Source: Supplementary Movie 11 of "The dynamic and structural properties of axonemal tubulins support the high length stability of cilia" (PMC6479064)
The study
The authors extract tubulin from the axonemes with salt, purify it on two columns, and watch it assemble in vitro onto stabilised (GMPCPP) bovine brain microtubule seeds fixed to a coverslip, to measure how these microtubules grow and shrink. There are no cells in the movie.

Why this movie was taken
It is a control for tubulin purity. The purified tubulin was put through an extra cycle of polymerisation, pelleting and cold depolymerisation before the assay. Imaging appears to be label-free interference reflection microscopy: microtubules look dark on a grey background, no colour marks a protein, and seed and new growth are not colour-coded. Single panel. The printed clock runs from 00:00 to 20:00 (min:s); 241 frames, about 5 s apart, at 28 °C. A scale bar is drawn but its length is not stated; the tubulin concentration is also not stated for this movie.

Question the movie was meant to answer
How do the length, shape and contrast of a microtubule and its ends change over time when it is assembled from cycled axonemal tubulin?

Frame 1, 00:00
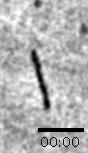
The system is a minimal assembly reaction: αβ-tubulin dimers from Chlamydomonas axonemes, in solution above short microtubule seeds of bovine brain tubulin fixed to the glass. The GMPCPP in the seeds hydrolyses very slowly, so they stay stable and serve as templates. Normally, GTP-tubulin adds to both seed ends, faster at the plus end, and hydrolyses its GTP after joining the lattice. A cap of unhydrolysed subunits protects the tip; when the cap is lost, protofilaments peel outward and the extension shrinks rapidly, usually back to the seed.

The extra cycle of polymerisation and cold depolymerisation selects assembly-competent tubulin and should discard proteins that do not co-cycle. If the dynamics belong to the tubulin itself rather than to a contaminant, they should survive this step.

At the start, one straight, stiff filament lies on the surface, about 1.3 scale bars long. It is dark along its whole length and ends abruptly, with no fainter or curved extension resolved at either tip. It is probably mostly or entirely seed, with little or no axonemal growth yet, but without labels a single frame cannot place the seed boundary or identify the plus end. Because interference contrast depends on both protein mass and height above the glass, the slight unevenness along it need not be structural.

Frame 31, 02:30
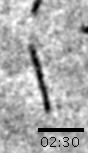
Axonemal tubulin is now adding to the seed template, and the filament lengthens slowly at both ends, from about 1.3 to about 1.5 scale bars in two and a half minutes. The end nearer the neighbouring filaments gains roughly 0.13 bar and the opposite end about half that. Such asymmetry would fit a faster plus end, but the gains are too small to assign polarity. No sampled frame shows an abrupt loss of length, so GTP-tubulin addition has probably outpaced loss at both tips, although a brief shrinkage between samples could be missed.

A neighbouring filament also extends farther into view, by a similar amount, so growth is probably not peculiar to one seed. The cycled tubulin is evidently assembly-competent.

The new growth continues along the seed's straight axis, as expected if the lattice extends directly from the template. The faster-growing tip ends faintly, perhaps because it is tapered or raised slightly off the glass; contrast cannot separate these.

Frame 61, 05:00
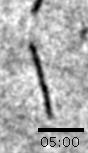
Axonemal tubulin keeps adding at both ends of the lattice, now somewhat faster at the end away from the neighbouring filaments. That end gains about 0.13 bar, gradually and along the same axis; the end nearer the neighbours gains about 0.08 net, taking the microtubule from about 1.5 to 1.7 bars. The earlier hint that the end nearer the neighbours was the faster, plus end is therefore weakened, and polarity remains open.

The near end loses about 0.1 bar of dark tip within five seconds, between 02:40 and 02:45, and has it back by 03:20. Regaining that much so soon is several times faster than the steady growth here, so a tip leaving and rejoining the glass fits better than subunit loss and regrowth, although a brief shrinkage cannot be excluded.

The filament entering from the side keeps its orientation through 04:50, then by 04:55 lies at a wide angle to it, shorter in view and paler. Tubulin addition or loss cannot turn a lattice, so this is probably a filament held at few points pivoting by thermal motion or flow. The main microtubule does not turn, so it is probably held more firmly.

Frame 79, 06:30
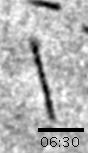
Axonemal tubulin addition still slightly outpaces loss on the main microtubule, taking it from about 1.7 to 1.8 bars. Both ends gain similarly, about 0.06 bar each. The end nearer the neighbours carries a faint, blurred tip by about 05:45 that persists; it could be an incomplete, tapered lattice or a weakly held extension fluctuating above the glass. The body stays straight, with no sign of rapid shrinkage.

The nearest neighbour reorients abruptly between 05:20 and 05:25, its visible end swinging through a wide angle, then settles by about 06:00. Assembly along a lattice cannot produce such a turn; more likely, a microtubule held at few points pivots by thermal motion or flow, then binds the surface again.

The filament at the side holds its turned position until 06:20, then swings back by 06:30 close to the direction it had before, and only its tip remains in view. A reversible turn like this confirms pivoting, and its polymer was evidently never lost.

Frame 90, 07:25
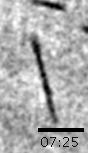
Axonemal tubulin at the end nearer the neighbours now carries a faint, sharply curved extension: the blurred tip hooks away from the neighbours and back alongside the body, very pale but present from about 06:30 onward. A complete tube would not bend this tightly by thermal motion, so this is probably a thin, incompletely closed sheet of protofilaments, though height above the glass may add to its low contrast.

The microtubule lengthens from about 1.8 to 1.9 scale bars in 55 seconds with no catastrophe visible. The clearer gain is at the end away from the neighbours, which creeps forward by about 0.06 bar and wavers by almost as much between samples; the other straight tip gains less. Polarity is still open.

The more persistent dark spots along the body keep their places along it, so the lattice is anchored and lengthens at its tips rather than sliding. The farther end tapers to a thinner, paler tip, probably newer lattice that is tapered or free to lift.

The nearest neighbour's tip moves forward by just under 0.1 bar, but the shared drift of the filaments accounts for part of that, so its growth here is uncertain.

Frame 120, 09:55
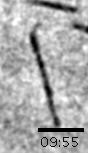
The curved extension at the end nearer the neighbours changes sides. Until 08:45 it hooks away from the neighbours; by 09:20-09:30 it bends toward them instead, about 0.25 bar long, paler than the body and veering sharply off the lattice axis, and it keeps that shape to 09:55.

Between the two shapes, the end lifts off the glass. Within five seconds, at 08:50, about 0.15-0.2 bar of dark tip disappears, and by 08:55-09:10 a patch lighter than the background stands where it was; polymer raised above the surface can reverse contrast in interference imaging. The dark tip then returns with the extension by 09:30. Loss and regrowth would have to be far faster than any growth seen so far, so the same polymer probably rose, turned over and landed again.

The curvature therefore existed before this landing, which suggests it belongs to the extension, probably an open sheet of protofilaments not closed into a tube, while contact with the glass may select the side it lies on.

The opposite end grows about 0.1 bar, stays straight and darkens. The nearest neighbour's tip jumps about 0.2 bar between 08:05 and 08:15, then nearly stalls, suggesting sliding or landing more than steady assembly.

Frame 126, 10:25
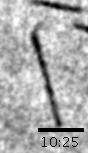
The microtubule made little or no measurable net growth in these 30 seconds. Both body ends hold their places once a slight shared sideways drift of the filaments is discounted. At the earlier pace, tubulin addition would move an end only a few hundredths of a scale bar, so slow growth could be hidden; this does not establish a pause.

The curved extension at the end nearer the neighbours persists throughout, bending the same way while the body stays straight. That steadiness argues against a freely flicking tip and fits an incomplete protofilament sheet with intrinsic curvature, or a flexible extension loosely held near the glass. It becomes paler and more diffuse by 10:25, perhaps because it lifts slightly or loses subunits, but the dark lattice behind it does not retreat. The curl has therefore neither visibly closed into straight tube nor led to catastrophe.

The nearest neighbour's tip advances slightly beyond the drift; a small slide explains this as well as growth.

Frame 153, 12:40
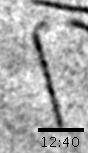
Axonemal tubulin is sustaining a curved, probably incomplete lattice without converting it into straight tube. The extension stays hooked the same way for these further two minutes. It becomes diffuse and reaches farther sideways at 11:30 and 11:55, then sharpens into an arc with a darker tip by 12:20. It ends perhaps 0.05-0.1 bar longer, but tip height could produce much of this variation, so elongation is only tentative. Persistence favours a relatively stable sheet over the brief peeling protofilaments of a shrinking end; the dark lattice behind it does not retreat.

The straight body holds at about 2.1 bars. Its opposite end now nearly meets the printed scale bar, which may hide further growth.

The filament beyond the curl extends one end by at least 0.1 bar before it leaves view at about 11:20, while its other end stays put, which fits growth better than sliding, though a lifted end may have landed. The filament pointing toward the curl advances just under 0.1 bar, mainly after 11:55, with a broader, blurred tip, perhaps also tapered or loosely held.

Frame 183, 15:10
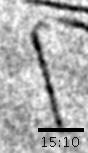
Axonemal tubulin still maintains the curved extension on the main microtubule, without clear conversion to straight tube or collapse. For another two and a half minutes the extension bends the same way. Its outer part fades and sharpens, and by 15:10 it turns over into a hook, but its length along the curve is essentially unchanged. The dark lattice at its base neither retreats nor advances measurably. This persistence still favours a sheet with few protofilaments, whose intrinsic curvature is not cancelled by closure into a tube, over a tip in catastrophe.

The filament pointing toward the curl grows steadily, its visible tip gaining about 0.25 bar at roughly 0.1 bar per minute. Its dark lattice follows by about 0.1 bar, mostly before 14:30, and a pale taper draws out ahead of it, most clearly by 14:50. Protofilaments there probably extend faster than the lattice behind them fills in, leaving an incomplete end here too, although a raised tip could look similar. The filament beyond extends roughly another 0.1 bar at the end in view, so assembly continues nearby.

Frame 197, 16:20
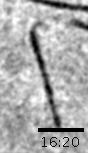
The neighbour pointing toward the curl loses its long, pale taper without its dark lattice collapsing. The taper does not simply shorten from its tip: by 15:35 it pales next to the dark lattice while an outer patch persists, and by 16:10 only a small isolated spot remains, nearly gone at 16:20. The visible end is then about 0.3-0.4 bar shorter, but the dark tip barely retreats once drift is discounted. Fading in place fits a flexible extension arching off the glass, or a weak sheet breaking and dispersing, better than orderly loss from the end. Subunit loss remains possible, but it has not spread into a visible catastrophe of the body.

Axonemal tubulin on the main microtubule keeps its curled extension, bent the same way with a sharp transition to dark lattice. Its outer hook weakens and the inner arc sharpens, within earlier fluctuations. The body shows no measurable growth or shrinkage, so incomplete ends evidently need not share one fate.

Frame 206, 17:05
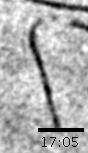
Curvature has spread from the pale extension back into lattice that had looked like finished, straight tube. Between 16:20 and 16:35 roughly the last 0.25 bar of dark lattice bends toward the side of the curl. At 16:35 it is paler above a fairly sharp bend, then it darkens again while the bend persists as a smoother arc through 17:05. The outer extension meanwhile opens from a tight hook into a shallower sweep, and the length along the curve barely changes. Shape has therefore changed more than polymer mass, with no sign of catastrophe.

Probably this segment was incompletely closed, or its tube opened, letting protofilament curvature act over a longer stretch. Alternatively, it came off the glass and was bent by its extension catching the surface; the visible tip stays almost in place while the lattice behind it bows outward, which fits a held end. The dark lattice at the curl's base was thus not necessarily complete tube, as earlier notes suggested.

The rest of the body stays straight. Beyond the neighbour pointing toward the curl, the small isolated dark patch is back by 16:45 and persists, with no visible link to that filament's dark tip. Some of its extension probably survives, raised in between.

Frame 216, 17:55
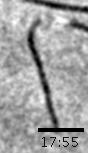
The neighbour pointing toward the curl shows that its extension was not destroyed: from about 17:40 a patch lighter than the background appears just beyond its dark tip, strong by 17:55, with the small dark patch still beyond it. Raised polymer can reverse contrast in interference imaging, so the neighbour's extension probably arches off the glass here, which favours lifting over disassembly for the earlier fading of the taper.

The main microtubule's bent end has settled into a stable shape: axonemal tubulin neither straightens it nor strips it away over these 50 seconds. The dark segment that bent after 16:20 stays bent in the same direction, and the paler outer extension keeps its shallow sweep. Length along the curve does not change, so lattice opening, closure or subunit loss cannot be read from it.

A freely swinging end would probably vary more, so the curve is likely held by the lattice's own structure, by contact with the glass, or both. This persistence does not separate incomplete closure from surface trapping. It does argue against the bend having been the first step of a catastrophe, since rapid depolymerisation would normally have consumed the end by now.

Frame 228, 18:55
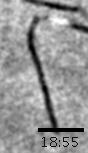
A second microtubule now loses contact with the glass near its end. The filament beyond the curl stays dark and nearly straight out of view through 18:50; at 18:55 its dark part ends abruptly, about 0.2 bar short of where it previously left view, and a pale segment veers off it toward the neighbour pointing at the curl. Within five seconds, this stretch has probably bent or lifted. Breakage or subunit loss could contribute, but the pale segment shows that some polymer remains.

The neighbour pointing at the curl keeps its light patch throughout, so its extension probably stays raised. A small dark patch lies beyond this, clearest at 18:35-18:45, close to the main microtubule's pale tip and seeming to touch it at 18:55. It may be the far part of the neighbour's extension coming back toward the surface, or a hooked end of the main curl; the frames cannot separate these.

The main microtubule keeps its bend, somewhat more open, with no clear gain along the curve. Its opposite end has not stalled completely: a faint dark trace in line with the body has come out beyond the printed scale bar, so tubulin has probably kept adding there slowly while hidden.

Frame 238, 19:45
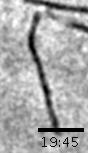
The filament beyond the curl gets its end back: its dark lattice again reaches almost out of view by 19:05, paler at the edge, and recovers full contrast by about 19:40. Restoring much of 0.2 bar in ten seconds is far faster than tubulin addition seen earlier, so the end probably lifted and settled again by degrees, and breakage, subunit loss or tube opening looks unlikely.

The neighbour pointing at the curl shows a pale extension again at 19:45, roughly 0.5 bar long, reaching toward the main microtubule. It replaces, between 19:40 and 19:45, the light patch beyond the dark tip. The extension was therefore probably there all along and dropped nearer the surface, so its earlier "loss" was largely lifting.

The main microtubule keeps its bend, but its outer segment straightens from about 19:00 and darkens, and its visible length along the curve increases by about 0.1 bar. Unbending alone would not add length; either tubulin is adding and filling in the sheet, or a raised part of it is settling onto the glass. A light patch just beyond its tip from about 19:20 suggests that some polymer is still raised there. No catastrophe is visible.

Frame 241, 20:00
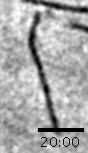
The neighbour's long pale extension fades in place again: its middle is already paler at 19:50 and lost in the background by 19:55, leaving a faint patch beside the main microtubule's tip at 20:00. The neighbour's dark lattice barely retreats, so a flexible extension lifting off the glass is again likelier than orderly disassembly, although breakage or subunit loss remains possible. The patch could belong to either filament's end.

The main microtubule keeps its bend and its darkened outer segment, without a clear change in length. The light patch beyond its tip remains.

Over 20 minutes, cycled axonemal tubulin has roughly doubled this filament, from about 1.3 to about 2.7 scale bars along its curve, with no catastrophe visible. The straight end supplied about 0.04 bar per minute for the first eight minutes and less after about ten, though the printed bar hides part of that. Slow growth and persistent curved ends therefore survive the extra cycle, as expected if they belong to the tubulin itself. A co-cycling contaminant, or surface effects on the curvature, cannot be excluded from this movie alone.

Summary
Axonemal tubulin adds to a stabilised brain-tubulin seed, and a microtubule lengthens while addition outpaces loss at its ends. The main filament grew slowly and straight at both ends, from about 1.3 scale bars at 00:00 to 1.9 at 07:25. From about 06:30 the end facing the neighbours carried a very pale hook bent away from them, probably a protofilament sheet not yet closed into a tube. At 08:50-09:10 this end lifted off the glass, seen as a light patch in place of the dark tip, and by 09:30 it had landed curved the other way. It then kept that direction, still hooked at 12:40. Around 16:20-16:35 the bend spread back into dark lattice, and it was still there at 17:55. From about 19:00 the outer segment straightened, darkened and gained about 0.1 bar, so the sheet may have grown and filled in, or settled nearer the glass. Total length was then about 2.7 bars along the curve. A neighbour's pale extension faded at 15:35-16:20, was replaced by a light patch at 17:45-19:40, reappeared at 19:45 and faded again: lifting rather than disassembly. No catastrophe was visible on the main microtubule.

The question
The movie answers this partly. Length is clear: the microtubule roughly doubles, growing straight at first (00:00, 07:25) with no rapid shrinkage; its sudden losses of dark tip at 02:45 and 08:50 are regained within about 40 seconds, far faster than growth. The straight end adds about 0.04 bar per minute early and then slows; the printed bar hides part of this, but the end shows faintly beyond it near the close. Shape is also clear: a persistent curve forms at one end (12:40), comes to include dark lattice (17:55) and partly opens by 20:00. Contrast is the weaker part. The extension begins pale and later darkens, as expected if protofilaments fill in, but height changes contrast too and can reverse it. The curl resembles that in the authors' movie of axonemal tubulin without the extra cycle, while their brain-tubulin movie shows straight ends that grow and repeatedly shrink. This supports the curl belonging to the tubulin, although a few filaments cannot exclude a co-cycling contaminant.

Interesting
First, only one end of the main microtubule curls visibly; the other stays straight (12:40, 20:00). This need not be a polarity rule, because in the companion movie without the extra cycle both ends carry curved extensions. Polarity-marked seeds, scored over many microtubules, would test whether one end curls more often.

Second, the extension changes side when it lifts (08:45 to 09:30), then neither collapses nor spreads into catastrophe for ten minutes before it straightens and darkens. Curvature probably belongs to an open sheet, while the glass fixes its direction. In brain microtubules, plus ends have also been seen as open, sheet-like or tapered (PMC6742484). Persistence is well supported; late closure is a guess. Cryo-electron tomography of ends fixed over time would count protofilaments, and labelled tubulin could measure mass independently of height.

Third, lattice that looked finished bends within about 15 seconds (16:20-16:35) while the visible tip hardly moves. Either its tube was incomplete or could reopen, or its end lifted and caught on the surface. I cannot choose between these. Repeating the assay with different surface coatings, or with microtubules suspended away from glass, would separate them.

